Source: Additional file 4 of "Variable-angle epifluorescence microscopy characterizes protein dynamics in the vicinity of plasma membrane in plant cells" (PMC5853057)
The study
The authors test VAEM, in which a laser enters the sample at a steep angle below the critical angle and lights a thin layer near the coverslip, for following proteins and organelles close to the plasma membrane in intact Arabidopsis thaliana seedlings.

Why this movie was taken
It belongs to a set of organelle recordings (Golgi, mitochondria, endoplasmic reticulum). The caption says it films mitochondria near the plasma membrane; the text names the marker line as mCherry-ssβATPase, a mitochondrial marker. The signal is shown in yellow, apparently a display colour. Seedlings were generally 4 to 5 days old, untreated here as far as stated; the tissue is probably cotyledon epidermis, but this is not given for this file. Single panel, 30 frames, 512 by 512 pixels, no printed clock or scale bar. Exposure was usually 100 ms; other series in the paper used 200 ms between frames, but the interval here is not stated.

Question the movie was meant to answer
How do labelled mitochondria in the cell cortex behave over time, and can they be followed individually with VAEM?

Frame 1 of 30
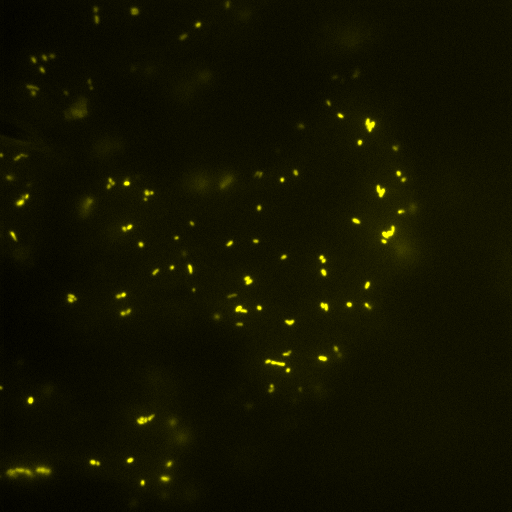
The mitochondria of these Arabidopsis cells form a population of separate organelles lying in the thin film of cytoplasm between the plasma membrane and, most likely, a large central vacuole. The marker carries the targeting presequence of the ATP synthase β subunit, which should deliver mCherry into the matrix, so its signal reports where mitochondria are and what shape they have, not how hard they respire. In other work, plant mitochondria travel mainly along actin filaments driven by class XI myosins, pause often, and exchange contents by brief fusion balanced by fission. The recording probes whether individual cortical mitochondria can be followed through such stops and runs.

At this moment the chondriome is mostly fragmented, as is usual in plants: dozens of round to short rod-shaped mitochondria lie well spaced. Others touch in pairs, small clumps or short chains; whether these are neighbours in contact, dividing organelles or branched single ones cannot be resolved here. Sharp, bright mitochondria are probably those closest to the plasma membrane, while the diffuse patches are probably organelles deeper in the cell. The population ends along a curved front, perhaps where the cell's outer surface bends away from the illuminated layer. Motility cannot be judged from one frame.

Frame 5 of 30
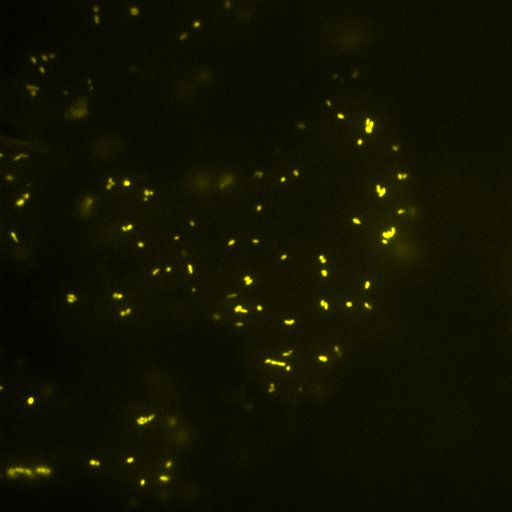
Most cortical mitochondria are paused or held in place, while a few make small, independent moves. Nearly all keep their position and shape, which rules out drift of the seedling as the cause of the moves. One small round mitochondrion shifts by roughly its own length, and a pair in the same cell region slides a similar distance while staying together.

Other changes are rearrangements within groups. At the curved front, two neighbouring mitochondria close the gap between them and swing from an oblique to a side-by-side arrangement, mostly midway through the interval. The uppermost heart-shaped cluster on the front progressively fills in its notch, whereas the similar one beside the swinging pair hardly changes. In another pair, one member starts to slip past the other late on. This suggests at least some clumps are separate organelles in contact, but no clear fusion or fission is visible.

Brief myosin pulls, actin movement or cytoplasmic jostling could all produce such short steps, with tethering to actin, ER or the plasma membrane probably holding the rest. No long runs appear, but with the frame interval unknown, this may simply be too short a window.

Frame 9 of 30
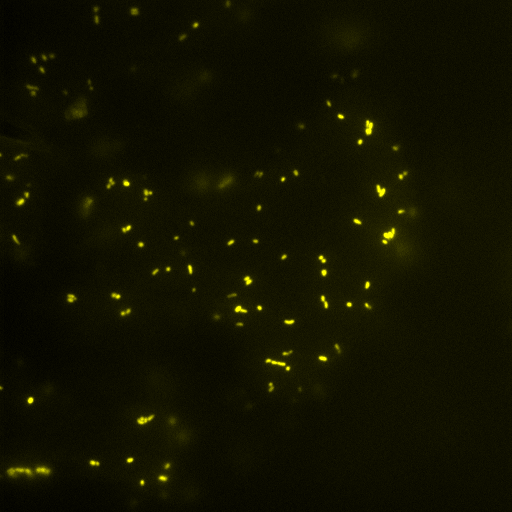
Single mitochondria are being moved while their neighbours stay put, so the forces act organelle by organelle rather than through bulk cytoplasmic flow. In one pair within the cortical population, one member slides steadily along its partner, which barely moves, until the two lie almost end to end. They began side by side, so this looks more like two separate mitochondria than one stretching before fission, although a connection too thin to resolve remains possible. A myosin pulling one partner along actin could do this, as could movement of the filament or ER that holds it.

At the curved front, the pair that had swung level keeps turning in the same sense, so the member that started on one side of its partner now lies obliquely on the other. This member has been passing around its neighbour without reversing, and it dims as it goes, so it is probably also sinking out of the illuminated layer. Directed carriage fits this better than rocking about a fixed contact. A nearby cluster draws its protruding lobe inward and becomes more compact.

Most other mitochondria stay in place apart from slight shifts or turns. No long run, clear fusion or completed division is visible, and individual organelles remain easy to follow.

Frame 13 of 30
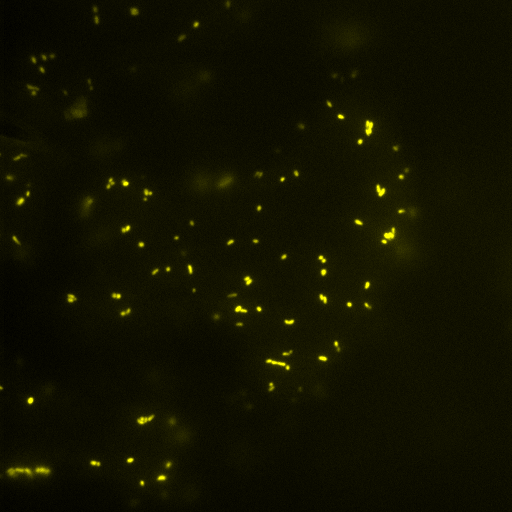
The paired mitochondria in mid-cortex close up again because the trailing member now follows the leader. The one that slid ahead keeps its forward position, while the partner that had stayed behind moves after it in the same direction, leaving the two oblique and partly overlapping. The pair thus advances in turns, first one member and then the other. Two separate organelles carried one after the other along a shared actin track or ER strand would fit, as would a stretched link between them pulling the second one forward. Recoil of the leader does not fit, because it does not go back.

Mitochondria probably also shift in depth. Near the lower part of the curved front, the leading member of a faint pair moves by about half its length and roughly doubles in brightness, and its partner brightens too, so both are probably rising toward the plasma membrane. Farther up the front, the member that had passed around its neighbour draws away and loses about half its signal, probably sinking deeper. Since the marker reports matrix location, neither change should be read as altered respiration.

Most other mitochondria stay anchored, with no long run or clear fusion or fission.

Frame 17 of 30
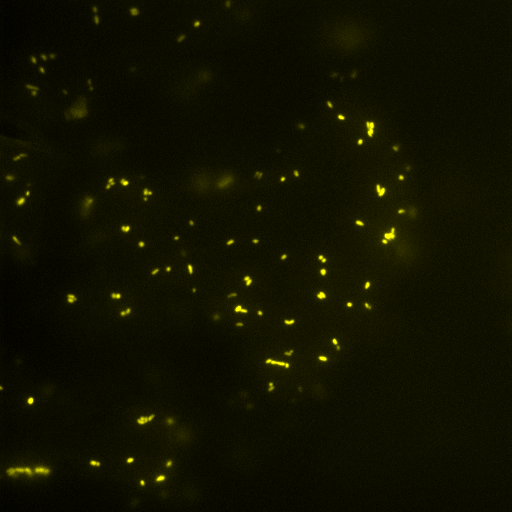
The cortical mitochondria keep making small local adjustments while most of the population stays anchored. In the mid-cortex pair, the trailing member finishes catching up with its partner over the whole interval, and the two oblique members pile into a compact cluster only at its end. Carriage of the second organelle up to a stalled or tethered first one would give this outcome. The closer contact is not evidence of fusion, since no mixing of matrix contents can be seen with a single marker.

In the lower part of the cell, the round mitochondrion beside the end of the elongated chain comes into line with it. It may be docking against a neighbour, but whether the chain is one long organelle or several in contact remains unresolved. The pair low on the curved front keeps moving along the front and brightening, as expected if it is still rising toward the plasma membrane.

A nearby single mitochondrion steps away from its neighbouring clump, mainly late on, and becomes smaller and dimmer, so it is probably sinking or tilting out of the illuminated layer. These independent moves again favour local actin–myosin or ER forces over bulk streaming, with still no long run or clear fission.

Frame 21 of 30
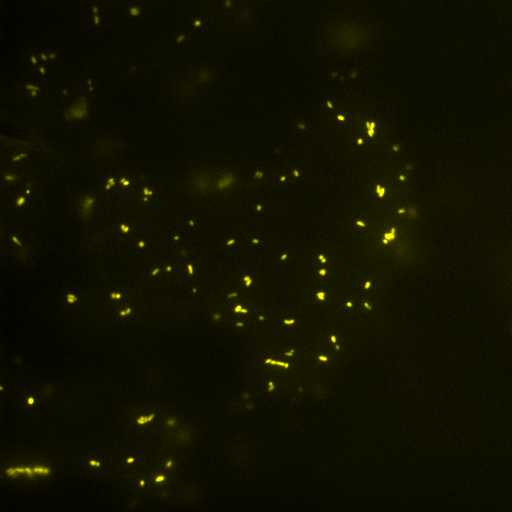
One cortical mitochondrion is being moved steadily in one direction on its own. It is the small, dim organelle that had left its clump earlier, and it advances by similar small increments throughout the interval, covering roughly its own length. A rod just inside the curved front also creeps on, more slowly and in another direction, so the carriage is local. A slow myosin pull along actin would fit, as would being carried by creeping ER or actin; the paths are still too short to call runs.

Lower along the curved front, the brighter member of a pair gradually draws away from its faint, nearly stationary partner. The two were already distinct organelles, so this is separation of neighbours rather than observed fission.

Clumps keep reshuffling without dispersing: a compact mid-cortex cluster becomes notched as its members shift, and the heart-shaped cluster midway along the front narrows as its arms draw together. Contacts thus seem loose enough to allow pivoting. Most other mitochondria remain anchored, with no clear fusion.

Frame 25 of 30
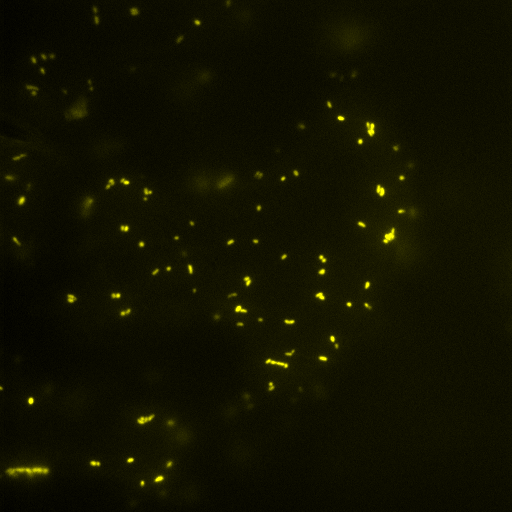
The cortical mitochondria keep regrouping locally while most stay anchored. In mid-cortex, one touching pair pivots from an oblique to a side-by-side arrangement, and the notched compact cluster opens into a longer oblique group as one member edges outward. Along the curved front, the heart-shaped cluster closes further into a compact oval. Loose contacts tugged by actin or ER would explain both opening and closing.

The small, dim mitochondrion that had been advancing slows to about a third of its earlier pace, so its directed movement has not become a run. In the separating pair lower on the front, the faint member now follows the bright one slightly, so it is not firmly fixed.

Elsewhere, a small mitochondrion that had been inching away from a larger one fades from view within a few frames, probably because it moved out of the illuminated layer. The dim spot just beyond was already there and is a different, deeper organelle. In the longest chain, at the lower edge of the field, a segment creeps toward its neighbour and the gap between them closes. Sliding into line, overlap and fusion cannot be distinguished with one matrix marker.

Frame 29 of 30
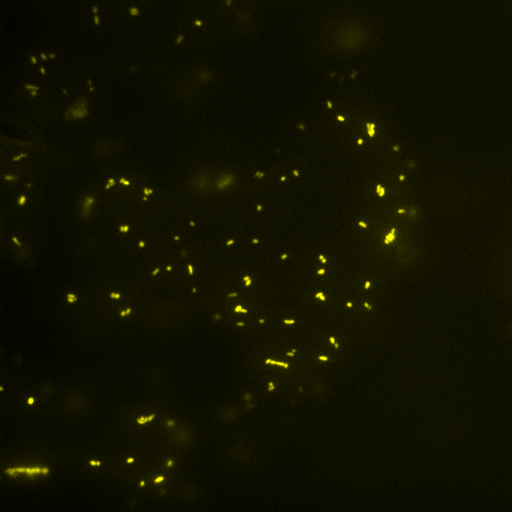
The cortical mitochondria end much as they began, held near fixed sites and jostled individually by small local forces. Lower on the curved front, the brighter member of the pair that had drawn apart moves back toward its faint partner until the two nearly touch. Separation was thus reversible, consistent with a loose tether or shared actin or ER support and not with the final step of division.

A small, dim mitochondrion in mid-cortex still creeps in small steps, well short of its own length. In the faint pair beside the elongated chain, one member shifts against the other while they stay in contact. At the front, an irregular cluster draws in its side lobe, while the compact oval still shows two distinct members, arguing against their having fused.

Most organelles remain individually traceable to this point, answering the method's question. The absence of long runs shows limited motility here; without the frame interval, it does not establish immobility.

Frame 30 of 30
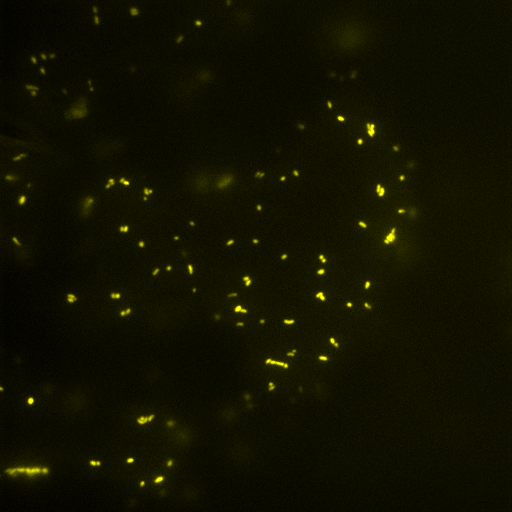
The cortical mitochondria are essentially unchanged over this single frame step: the clusters, the chains and nearly every lone organelle keep their place and shape. The displacements described earlier therefore built up over several frames, as expected if most organelles are tethered and only intermittently tugged, although the unknown frame interval prevents any estimate of speed.

The pair low on the curved front is the exception: it closes its remaining gap a little further, continuing the approach of the preceding frames. The shift is only a fraction of a mitochondrion's length, but it is larger than the change in any other group examined, including the stationary ones. Its two members still differ in brightness and form, so they can be read as touching neighbours, with no evidence of fusion. The compact oval farther up the front also keeps a visible division between its members.

The recording thus ends with a mostly anchored, individually traceable population. Whether actin, ER or plasma-membrane contacts hold it there cannot be decided from a matrix marker alone.

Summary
Cortical mitochondria in these Arabidopsis cells behave as mostly separate organelles, held near fixed sites and shifted individually by small forces. The matrix marker reports their position and shape, not their activity. In other work, actin and class XI myosins drive most plant mitochondrial movement, and pauses include rotation and oscillation (PMC2694364); here the motor and the tethers are inferred.

About three quarters of the organelles followed from frame 1 to 30 ended within half a mitochondrion's length of their start. In mid-cortex, one member of a pair slid ahead (frames 4–9), its partner then followed (9–16), and the two piled into a compact cluster (16–17) that later opened (21–25). At the front, one mitochondrion passed around its neighbour in a single sense, then moved off and dimmed (1–17). A round one aligned with an elongated chain by frame 17 and stayed there. Another left its clump and crept away, fastest around frames 15–21. A pair low on the front brightened, drew apart, then nearly touched again by frame 29. One heart-shaped cluster narrowed to a compact oval by frame 25. No long run, clear fusion or completed division was seen.

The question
The movie answers the question partly. Individual tracking is clearly shown: most sharp mitochondria can be matched from frame 1 to 30, and single movers can be followed among stationary neighbours (frames 5–13 and 17–25). Their behaviour is mainly anchorage, with short independent shifts and pivots, a few slow one-way displacements and occasional reversals.

Tracking weakens where mitochondria touch, or where they dim and probably leave the illuminated layer, as at the curved front (frames 5–17) and beside a larger mitochondrion (frames 21–25). Without a frame interval or scale, speed and pause length cannot be given, and rare long runs may have been missed. Golgi bodies in the companion recording of the same frame count are almost as still, so the quiet may reflect a short window or generally quiet cells and need not be special to mitochondria. Fusion and fission cannot be resolved.

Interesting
1. Two nearby segments in the lowest chain are separated by a gap that narrows as one segment creeps toward the other, and it closes by frame 25. A new dip then opens within the advancing segment (frames 27–30). Organelles sliding along one another would explain both; fusion is possible but not needed. The closed gap is fairly certain. Photoconverting a matrix protein in one segment would show whether contents mix.

2. Touching mitochondria pivot and slide yet rarely disperse (frames 5–30). Some may be held by direct adhesion, shared ER or a common actin filament. I am confident of the persistence, not of its cause. Imaging with ER and actin markers, with and without latrunculin B, would help; a *friendly* mutant, in which mitochondria stay associated for longer (PMC13123921), would test clustering control.

3. A rod inside the front and another low in the field creep in opposite directions across frames 1–25, each by about its own length, and the mid-cortex pair advances one member after the other. This argues against seedling drift and suggests slow local carriage, perhaps along shared tracks. I am moderately sure. Timed tracking in myosin XI mutants would test motor dependence.

